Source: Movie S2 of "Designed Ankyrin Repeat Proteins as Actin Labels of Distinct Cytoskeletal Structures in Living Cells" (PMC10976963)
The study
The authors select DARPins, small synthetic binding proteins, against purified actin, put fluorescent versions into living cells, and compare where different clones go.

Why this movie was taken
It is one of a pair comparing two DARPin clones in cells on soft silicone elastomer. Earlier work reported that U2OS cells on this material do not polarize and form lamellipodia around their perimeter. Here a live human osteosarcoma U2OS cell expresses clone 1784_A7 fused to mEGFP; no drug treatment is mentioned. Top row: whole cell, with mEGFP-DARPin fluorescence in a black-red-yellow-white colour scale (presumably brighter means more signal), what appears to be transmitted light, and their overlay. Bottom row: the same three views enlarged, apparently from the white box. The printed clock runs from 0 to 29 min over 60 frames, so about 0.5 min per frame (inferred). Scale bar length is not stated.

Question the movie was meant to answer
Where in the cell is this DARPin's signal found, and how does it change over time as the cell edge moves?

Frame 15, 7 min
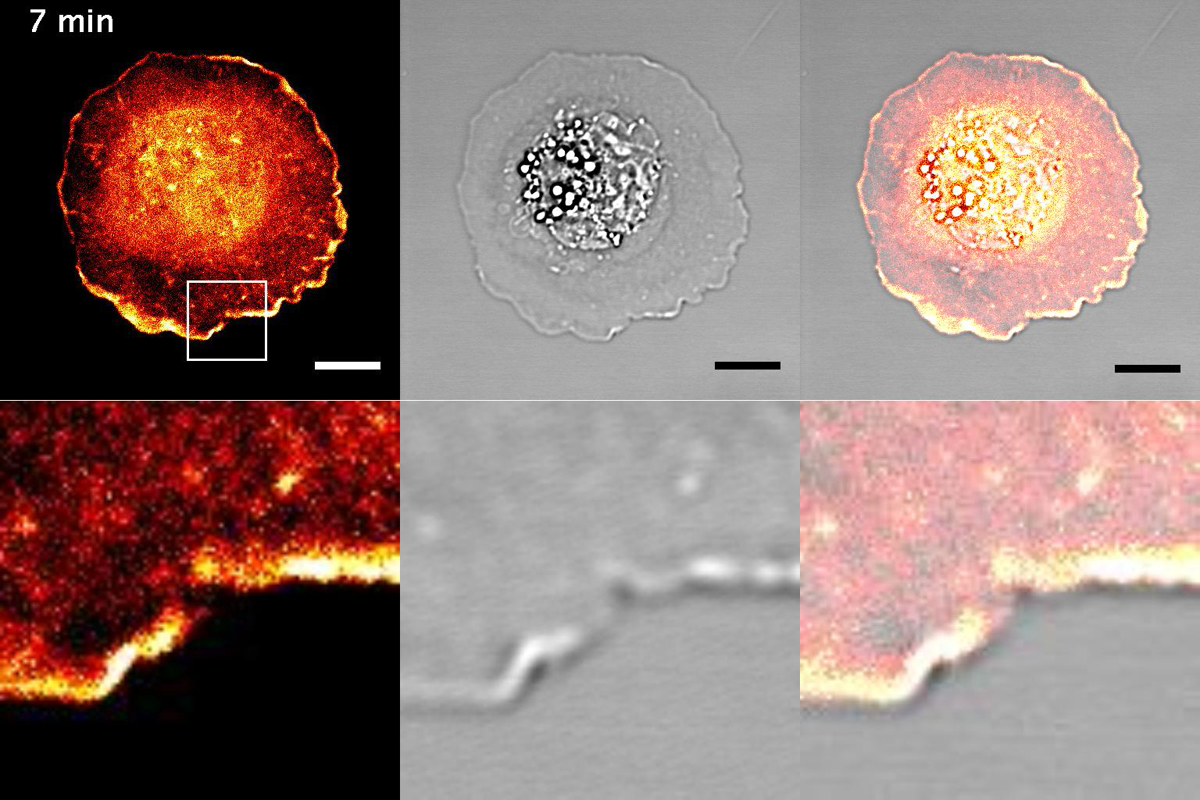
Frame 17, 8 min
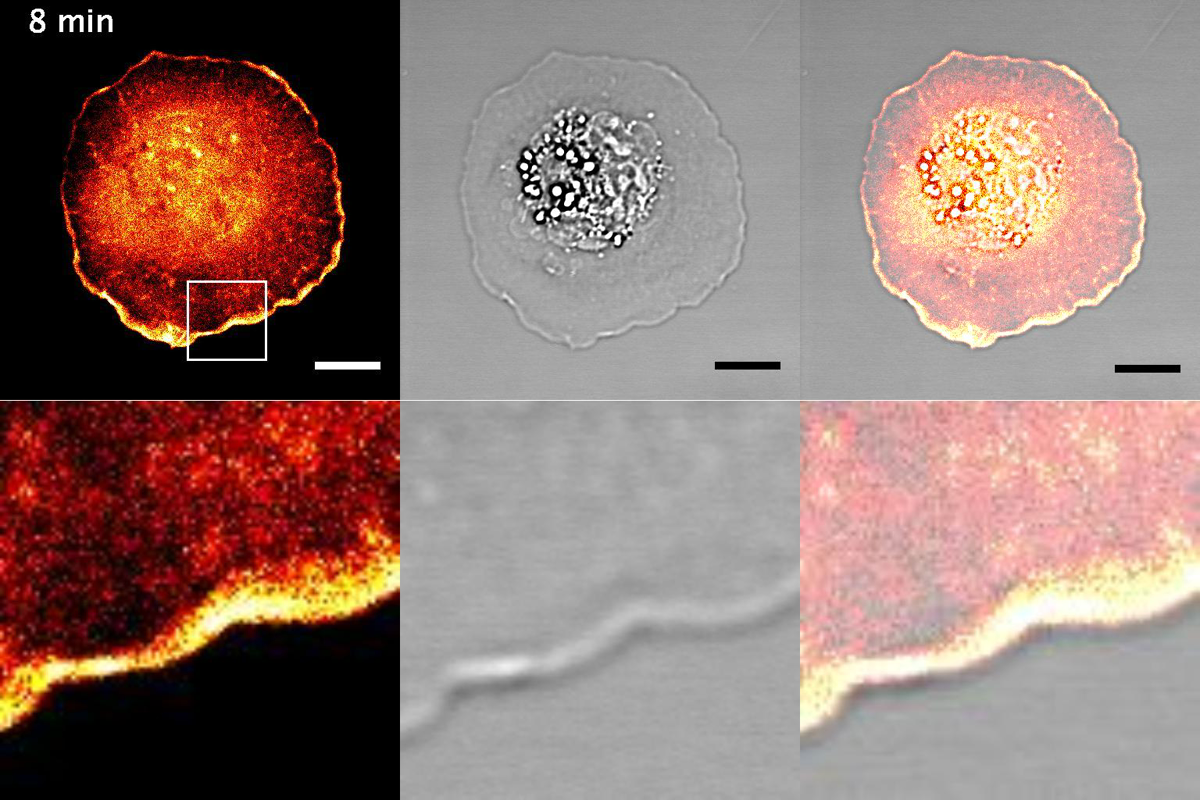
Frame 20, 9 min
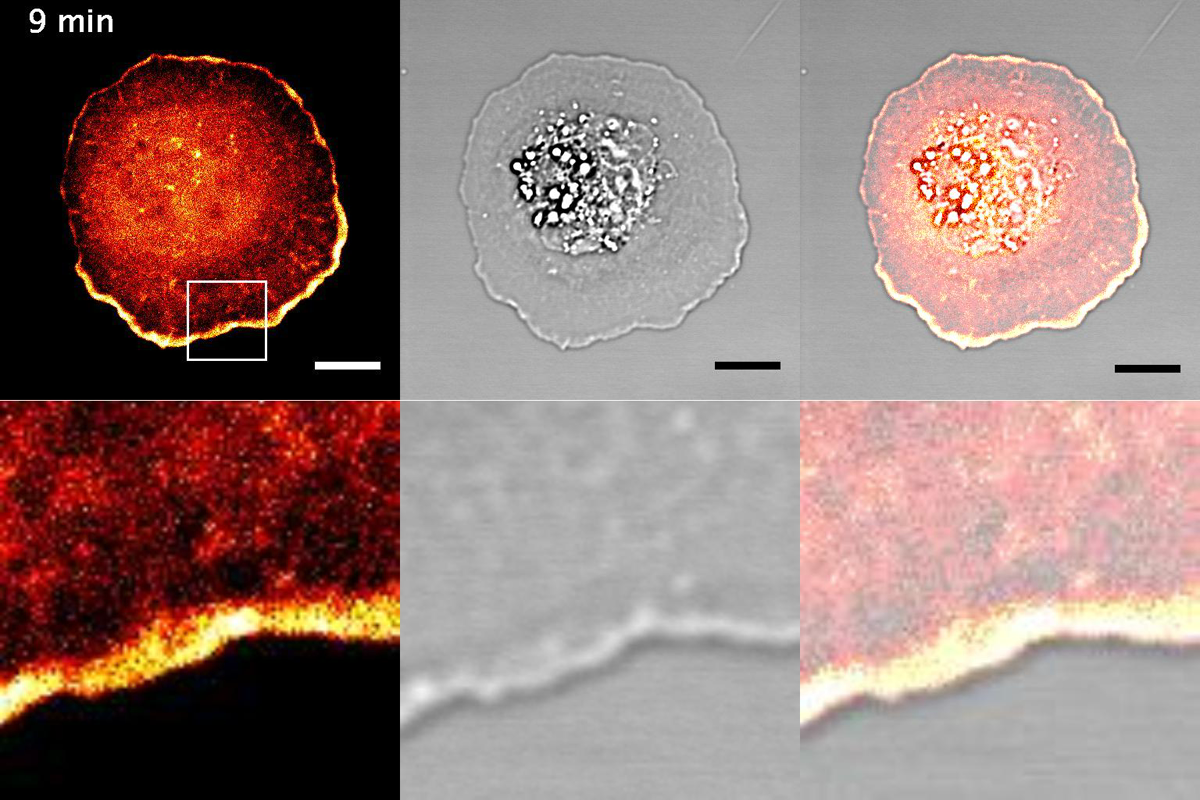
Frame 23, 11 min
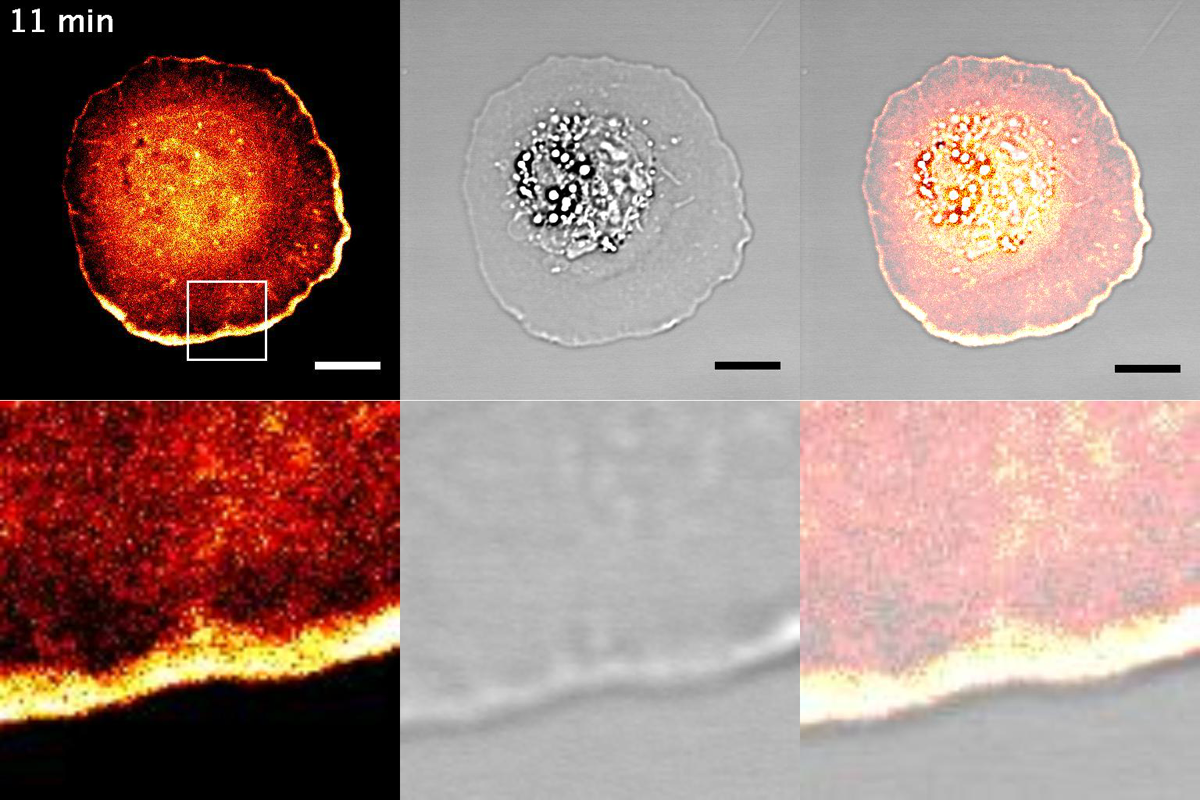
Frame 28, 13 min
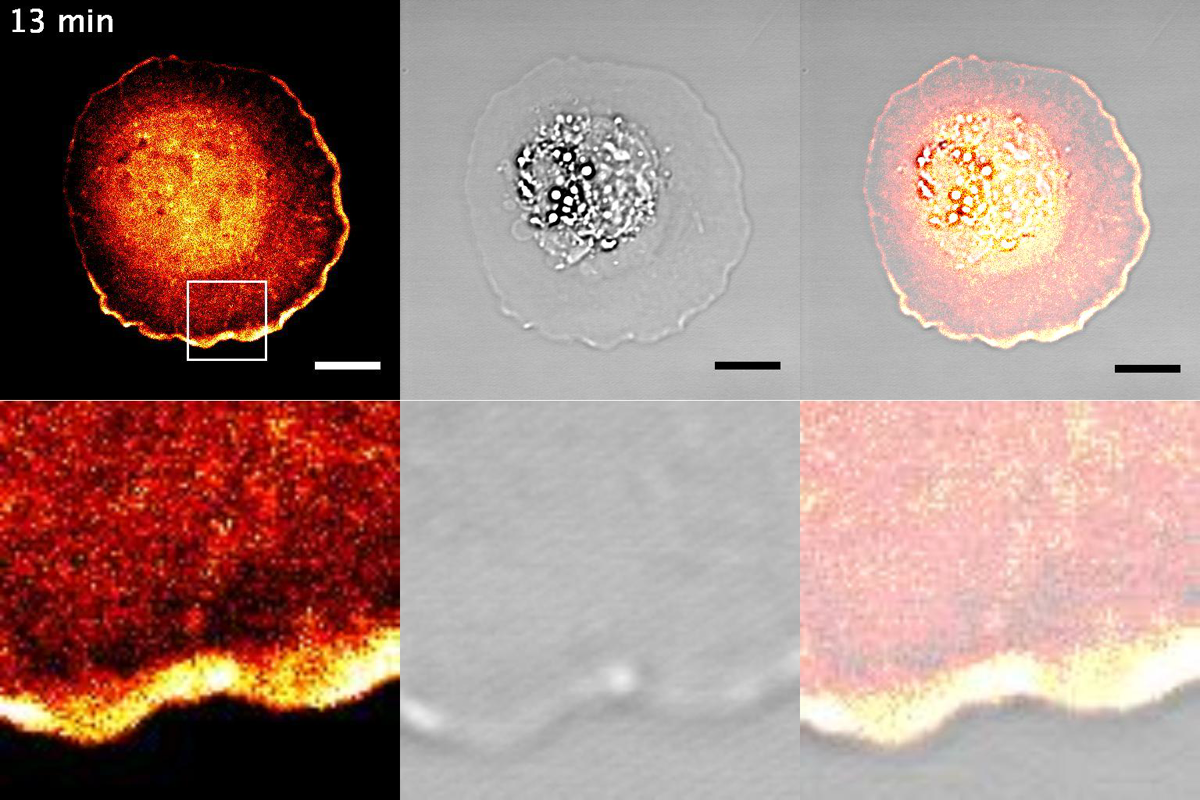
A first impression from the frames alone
An intense ridged rim is often followed within a frame or two by a dim or DARPin-free margin, then by refilling. Seen: ridged, very bright rims at about 7, 15, 17 and 22 min are followed by thin, ragged or almost empty edges at about 7.5, 16, 17.5 and 23 min, and the same stretches then refill with a broad, weakly ridged band. Established: lamellipodia can lift into ruffles when adhesion fails while actin keeps assembling. Inference: folding may remove the old network from the margin, so that a nearly bare edge must restart nucleation, making folding a reset step rather than a by-product. What is unexplained is how dense actin becomes nearly undetectable in about half a minute with little signal left behind.

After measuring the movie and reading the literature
Ridged cell edges briefly lose their actin signal
In the one cell filmed, where the rim buckles into a ridge its actin-probe signal dropped by the next frame in 52 of 56 ridges, but left a really dim margin in only 15, as normal ruffling with fast actin turnover would predict.

A lamellipodium is a thin sheet pushed out by a branched actin network that is built at the edge and taken apart within seconds to a minute. If it fails to hold the substrate it can lift into a ruffle. The first reader saw bright ridged rims give way to dim or bare margins that refilled, and proposed that folding resets the edge.

What cannot be tested comes first. One confocal plane, one cell and 30 s frames cannot separate actin disassembly from lifting out of focus, and nothing here tests whether the ridge causes the loss.

The order of events is real. I defined ridges from transmitted light alone, over the whole perimeter, and found 56. Signal was below its peak in the next frame in 52 and below its pre-ridge level in 41, but a dim margin followed within two frames in only 15, and 22 kept at least 0.9 of normal signal. Of the 15 dim ones, 11 had refilled by the third frame. So a drop is usual and a bare margin is not. The clearest case falls from 2.10 to 0.32 of the interior level in two frames and rebuilds to 1.80 in four; ridges at frames 33, 43 and 52 leave no dim margin.

Bright things tend to dim, so I compared smooth rims with equal level in that frame and the one before. They did not fall (35.0 to 38.5), while ridged rims fell from 36.6 to 23.0. Matching edge movement did not remove the effect, nor did other thresholds. The reader's second refutation, that smooth rims lose signal as often, is not met; the first, conserved volume signal, cannot be tested. Yet three quarters of dim onsets had no ridge one frame before, so ridging is not the only route unless brief ridges were missed.

Loss within half a minute needs no new explanation. In Movie S4 the same clone's rim peaks halve in a median 20 s, the probe exchanges in about a second, and lamellipodial actin elsewhere has a half-life near 13 s. Ridges sit at the switch from advance to retraction, and the lost signal does not reappear inland in the plane. Ordinary ruffling with fast turnover is the best account.

The paper uses this movie to compare probes; Figures 4, 5, 7 and S12 show no ridges or rim loss. A review already describes ruffles that fold, form within a minute and cycle through disassembly. What remains new is the matched comparison, in one cell, with no other movie able to repeat it.

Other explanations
1. Lifting out of the single focal plane with actin intact: about 15% as the main cause, likely contributing in some events. For: rim loss is not matched by gain inland. Against: frame 48 transmitted light shows a thin ragged edge and no blurred ridge inland, a weak point. Not excluded.
2. Regression to the mean: rejected as sufficient. Smooth rims matched on level at t and t-1 do not fall (35.0 to 38.5) while ridged rims fall 36.6 to 23.0.
3. Retraction causes both ridge and loss. Matching displacement leaves the difference, CI -0.32 to -0.19, but 30 s displacement is a coarse match. Not excluded; it is part of the best account.
4. Scaling, focus drift or edge-tracking error: under 5%. Per-frame scaling is real but cannot dim one sector relative to its neighbours; the drop holds in lab-fixed windows.
5. Folding as a causal reset forcing new nucleation: about 10%. Timing fits; there is no marker or perturbation, only 15 of 56 ridges leave a dim margin, and most dim onsets lack a seen ridge.

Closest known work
Nearest: PMC11507850 (opened, passages), a review: linear ruffles fold backward at the edge, form within 1 min, and cycle persistently through formation and disassembly, as a result of inefficient lamellipodial adhesion. Same: fold, quick loss, repeat. Left as new: only the matched comparison of ridged with smooth bright rims, in one cell.
PMC3914813 (opened, passages): model in which lamellipodial filament density rises, collapses and restarts by random nucleation. Same: loss and renucleation. Differs: no folding.
PMC12752515 (opened, passages): Rap2 accumulates on retracting ruffles. Same: ruffles followed in transmitted light and fluorescence. Differs: not an actin signal.
PMC7407199 (opened, passages): photoactivated actin at B16-F1 control edges, about 13 s. Same: network lifetime below one frame here. Differs: no ruffle analysis.
PMC2535565, PMC4167701: not opened, search openings only.
Search covered openly licensed papers by title and abstract; older ruffling papers may be missing.

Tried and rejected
Not sufficient as explanations: regression to the mean, displacement alone, relocation inland in the plane, threshold or sector choice, frame scaling. Corrected on checking: the S4 half-fade median is 20 s with quartiles 15 and 40 s, not 15 s as first written. The first lab-fixed comparison was not matched in that measure (38.5 v 31.2); repeated with proper matching, the effect held. Against the reading: incomplete refilling in lab-fixed windows, 22 of 56 ridges without clear loss, three quarters of dim onsets without a preceding ridge; at lag 4 ridged rims are again slightly lower (0.98 v 1.05). S4 rows overlap and the edge finder jumps in places. A first script failed. Sector-frames are not independent; intervals resample frames, and the cell number is one.

